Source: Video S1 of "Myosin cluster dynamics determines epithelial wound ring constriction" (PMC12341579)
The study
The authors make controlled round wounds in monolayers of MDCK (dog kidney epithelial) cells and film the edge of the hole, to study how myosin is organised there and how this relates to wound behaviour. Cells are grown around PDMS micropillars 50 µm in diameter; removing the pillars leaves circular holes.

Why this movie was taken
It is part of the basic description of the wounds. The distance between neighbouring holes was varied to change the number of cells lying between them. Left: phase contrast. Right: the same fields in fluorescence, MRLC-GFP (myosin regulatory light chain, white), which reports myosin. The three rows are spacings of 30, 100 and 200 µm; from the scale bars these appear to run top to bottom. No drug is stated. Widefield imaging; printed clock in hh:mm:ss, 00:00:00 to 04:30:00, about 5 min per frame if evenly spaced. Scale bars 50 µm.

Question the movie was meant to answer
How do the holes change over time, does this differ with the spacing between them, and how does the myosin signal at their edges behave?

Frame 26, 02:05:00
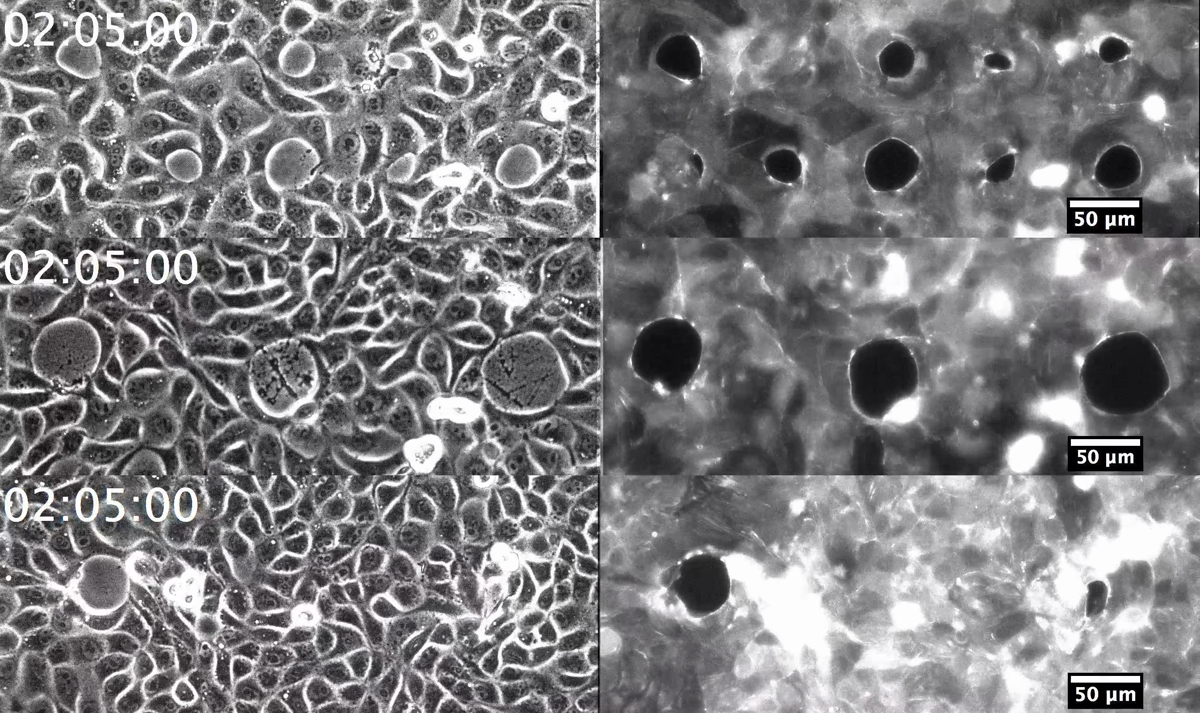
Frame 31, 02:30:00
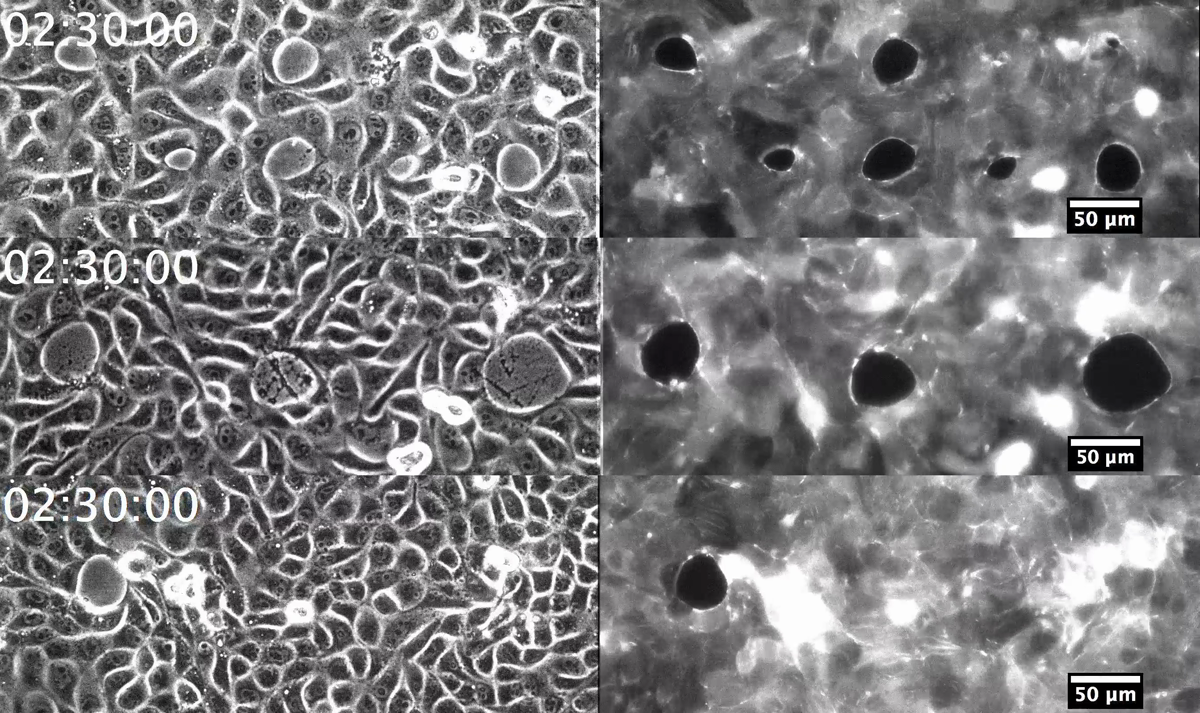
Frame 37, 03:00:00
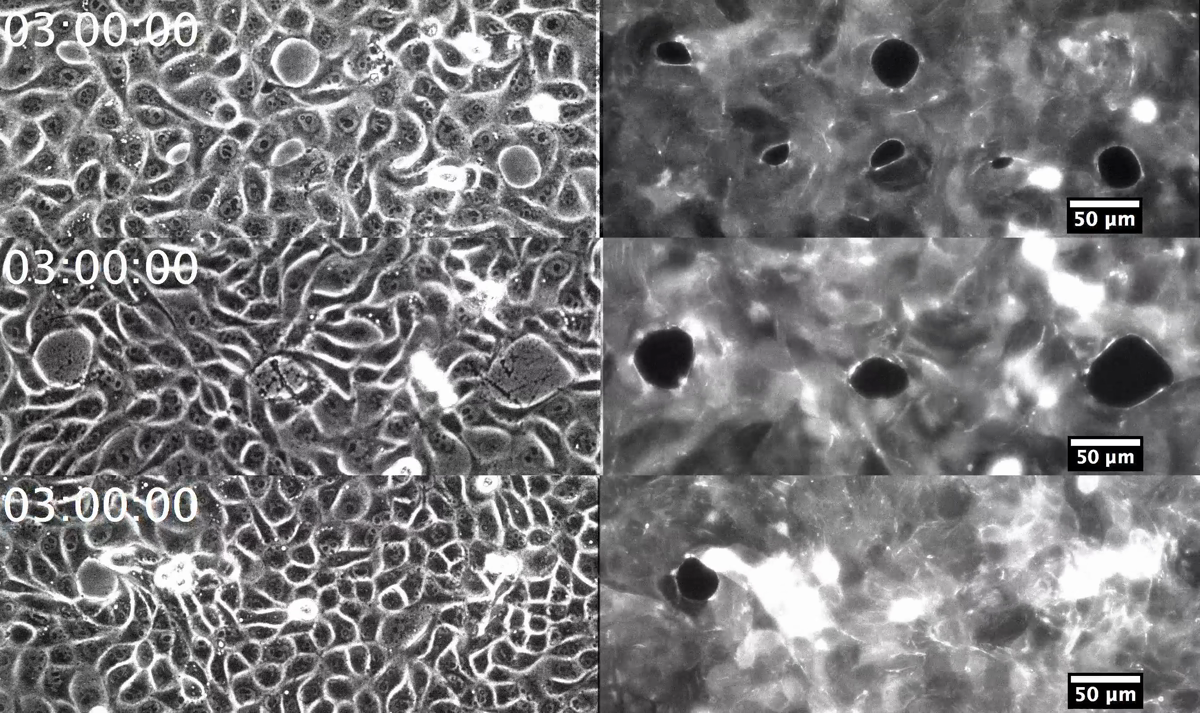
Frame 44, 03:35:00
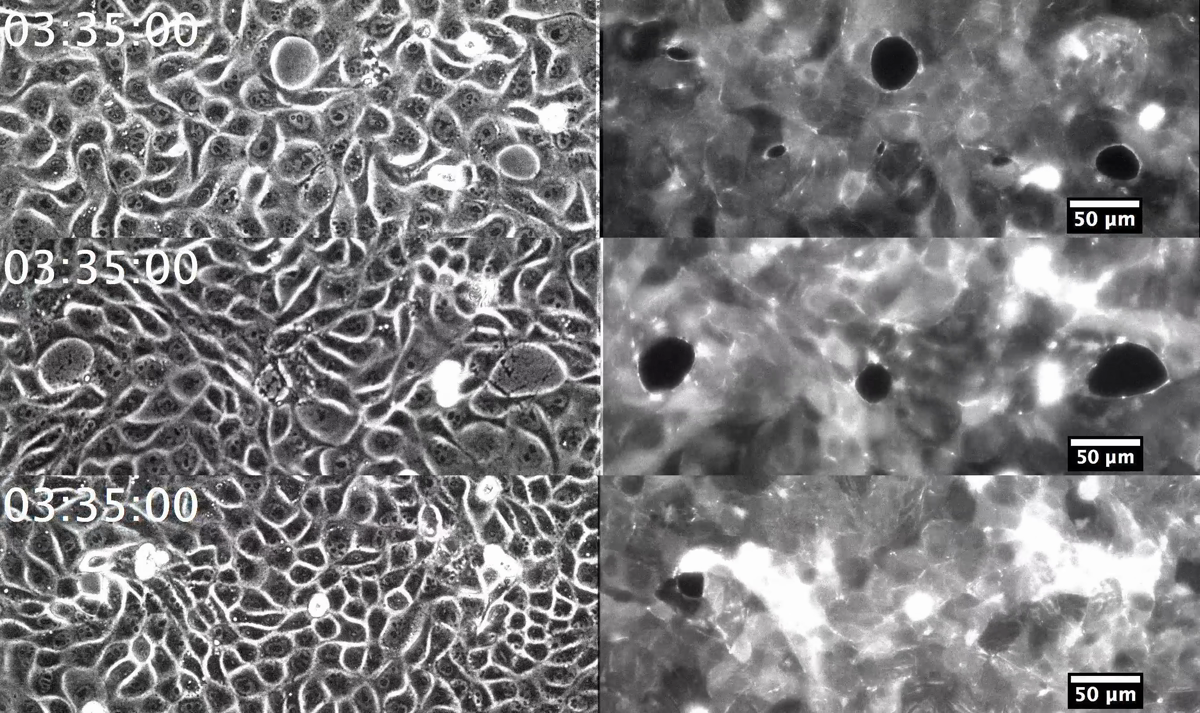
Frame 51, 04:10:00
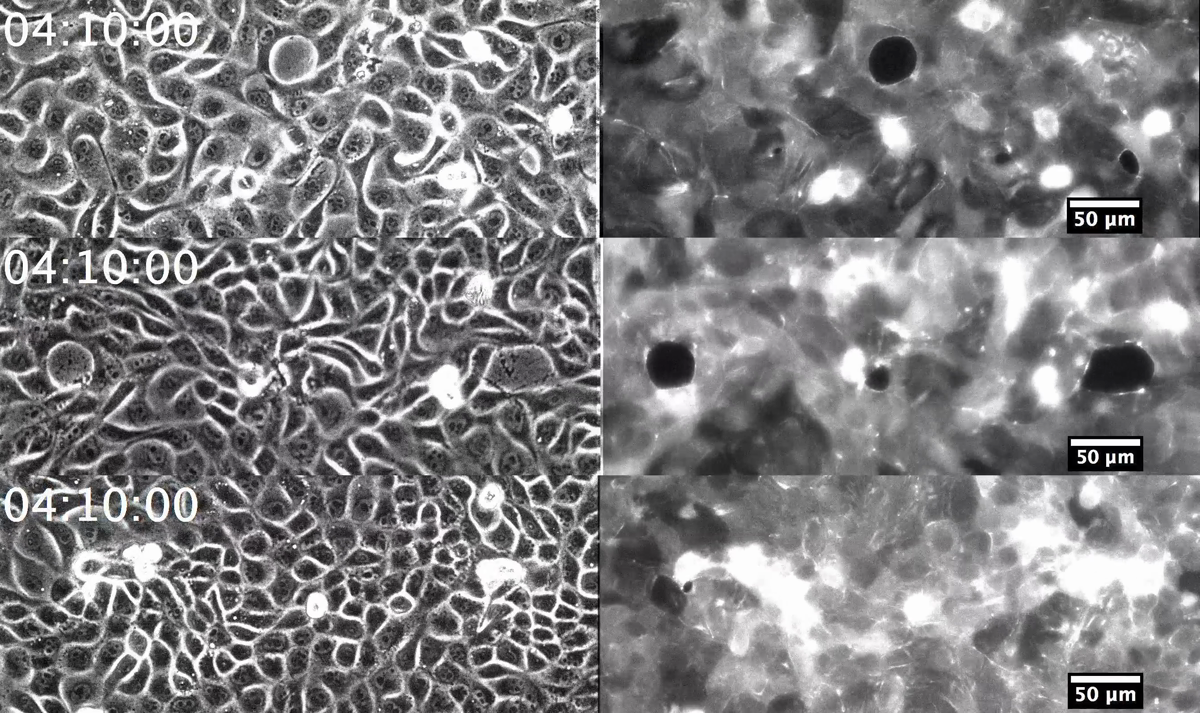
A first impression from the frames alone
One hole stays open, round and thinly rimmed while every neighbouring hole closes. Seen: the hole shrinks to about 25 µm, widens to about 31 µm between 02:05 and 02:30, then stays near 33 µm to the end with a smooth outline, while its upper neighbours and the hole below it seal. Inference: the rim may have reached a balance between line contraction and tissue pull. Alternatively, neighbouring closures consume the shared tissue slack, so holes compete and one survives. A steady round hole differs from a torn or ragged edge and from simple slow closure. It could also reflect poor local adhesion or a substrate defect.

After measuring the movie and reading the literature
One wound reopens and stalls while neighbours close
In a sheet of kidney cells with ten closely spaced round holes, one hole shrank to about half its width, widened again over about an hour and then stayed nearly unchanged while the other nine closed or almost closed; why it did so is not settled.

What is untested comes first: nothing here measures force or adhesion, so the cause of this event is open, and two proposed causes did poorly when tested.

Round wounds in an MDCK sheet normally shrink because a myosin-rich ring pulls their edge shut. One of the ten whole holes in the closely spaced row (1 of 15 in the movie) did otherwise. It shrank from 44.6 to 24.2 µm by 02:05, widened from about 02:15 to 34.5 µm at 03:20, and was still 32.5 µm at 04:30. The phase-contrast edge agrees. The other nine closed, apart from a pinprick at one. The first reader's observation stands.

It is the extreme of a spread rather than a separate class. Seven of the other 14 holes widened by at least 1.5 µm, four row mates paused for 70-110 min before closing, and a hole in the 100 µm row went 135 min without net closure after widening by about 10 µm, though beside a bright cell with a ragged edge. The film ends before the 400 min quoted for closure.

A ring that weakens and loses to the sheet was my first reading. The late ring is indeed faint: rim signal relative to cells behind falls from 1.67 to 1.36 to 1.15. But when reopening begins the rim does not dim; the cells behind brighten. Against the whole-row signal the rim had declined somewhat earlier, and during widening it is clearly lower in only 2 of 8 widening holes. Rim strength predicts closing rate only weakly (mean rho 0.17, p = 0.052).

Competition between holes is not supported either. The neighbour below closed fastest during the widening, and the rim moved most towards it, but shifted traces match as well in 19% of cases, and summed neighbours show nothing (r = 0.10). With pillars in place one ring of six retreated and recovered without a closing neighbour. The test has little power. Hidden residue under the hole also remains possible, given PDMS bonding and Pluronic.

What is seen is outward movement of the surrounding cells; a near-balance of ring and sheet is inferred. The paper reports no such case: Fig S2 gives means and positive speeds, and Fig 2E shows reopening only under ML-7. PMC4309897 already describes partial closure, a force balance and reopening when contractility is blocked. What is left as new is one spontaneous example, to be tested with many stalled rings, coating checks and ring cuts.

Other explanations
1. Pull from, or competition with, closing neighbours (about 20% as main cause; perhaps a contributor). For: the hole below shrinks fastest at f33-38 while this one widens; the rim moved most towards it (bottom edge +10 px, top -3.5 px, row drift -4 px); area rates r = -0.54. Against: 19% of circular shifts do as well; summed adjacent neighbours r = 0.10, with 57% of shifts at or below it; over 7 targets tested besides this one, only one reaches 5%; near pairs (mean rho -0.23) barely differ from far pairs (-0.15). A 100 µm-spaced hole widened too, and a ring with pillars in place retreated by 10.5% in area and recovered with no neighbour closing. Few holes, low power: not excluded.
2. Poor local adhesion or coating defect (about 20%). For: PDMS bonded to plasma-treated glass, then Pluronic; MDCK cells cannot close 100 µm non-adhesive gaps. Against: the floor looks smooth in phase while holes with visible marks close; it does not by itself explain widening. Untested: a coating cannot be seen here.
3. Rearrangement or division of cells at the rim (about 10%). Cells at the lower left change contact around f29-38 and a compact cell sits above; not counted.
4. Slow tail of normal closure (about 5% alone): the film stops at 270 min, closure is quoted to 400 min; a 10 µm widening is not slow closure.
5. Artefact (<2%): both channels agree.

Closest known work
Nearest, PMC4309897 (opened by word search; Nat Commun 2015): gaps over non-adherent substrate close only partly depending on size (150 µm: about 80% partial in HaCaT), MDCK cells do not close 100 µm gaps in ~40 h, a force balance between cable and resisting cells is modelled, and laser cutting or blebbistatin relaxes a partly closed gap. Same: partial closure and reopening when contractility drops. Left as new: one spontaneous, undrugged reopening and stall of a 50 µm wound among nine closing ones.
PMC13469578 (opened by word search): modelled spontaneous holes in monolayers, closing or persisting with friction and activity; no pillar-made wounds.
PMC13016479 (opened by word search): review noting models that predict closure, shrinking or further rupture.
PMC4510701, PMC13404738: not opened, abstracts only.
PMC12341579 (source, opened): ML-7 and ablation widen wounds; no spontaneous case.
Searches for interacting or competing wounds gave no direct match.

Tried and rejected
Threshold or brightness artefact: rejected by phase-contrast diameters. First fixed-threshold tracking was upset by flicker; replaced by an adaptive contour. My earlier reading that ring myosin drops at reopening: weakened by a check, because the cells behind brighten and the rim itself does not dim. Neighbour sealing as trigger: circular-shift test not supportive. Rim myosin as a general predictor of closing: weak (p = 0.052). Scale: nominal 50 µm pillars in mmc7 and the 100/200 µm rows measure well above 50 µm by their bars, so sizes between panels may be off. Tests needed but not possible here: recoil after cutting, coating check, traction or tissue strain, many stalled holes, and cluster tracking at 1 min.

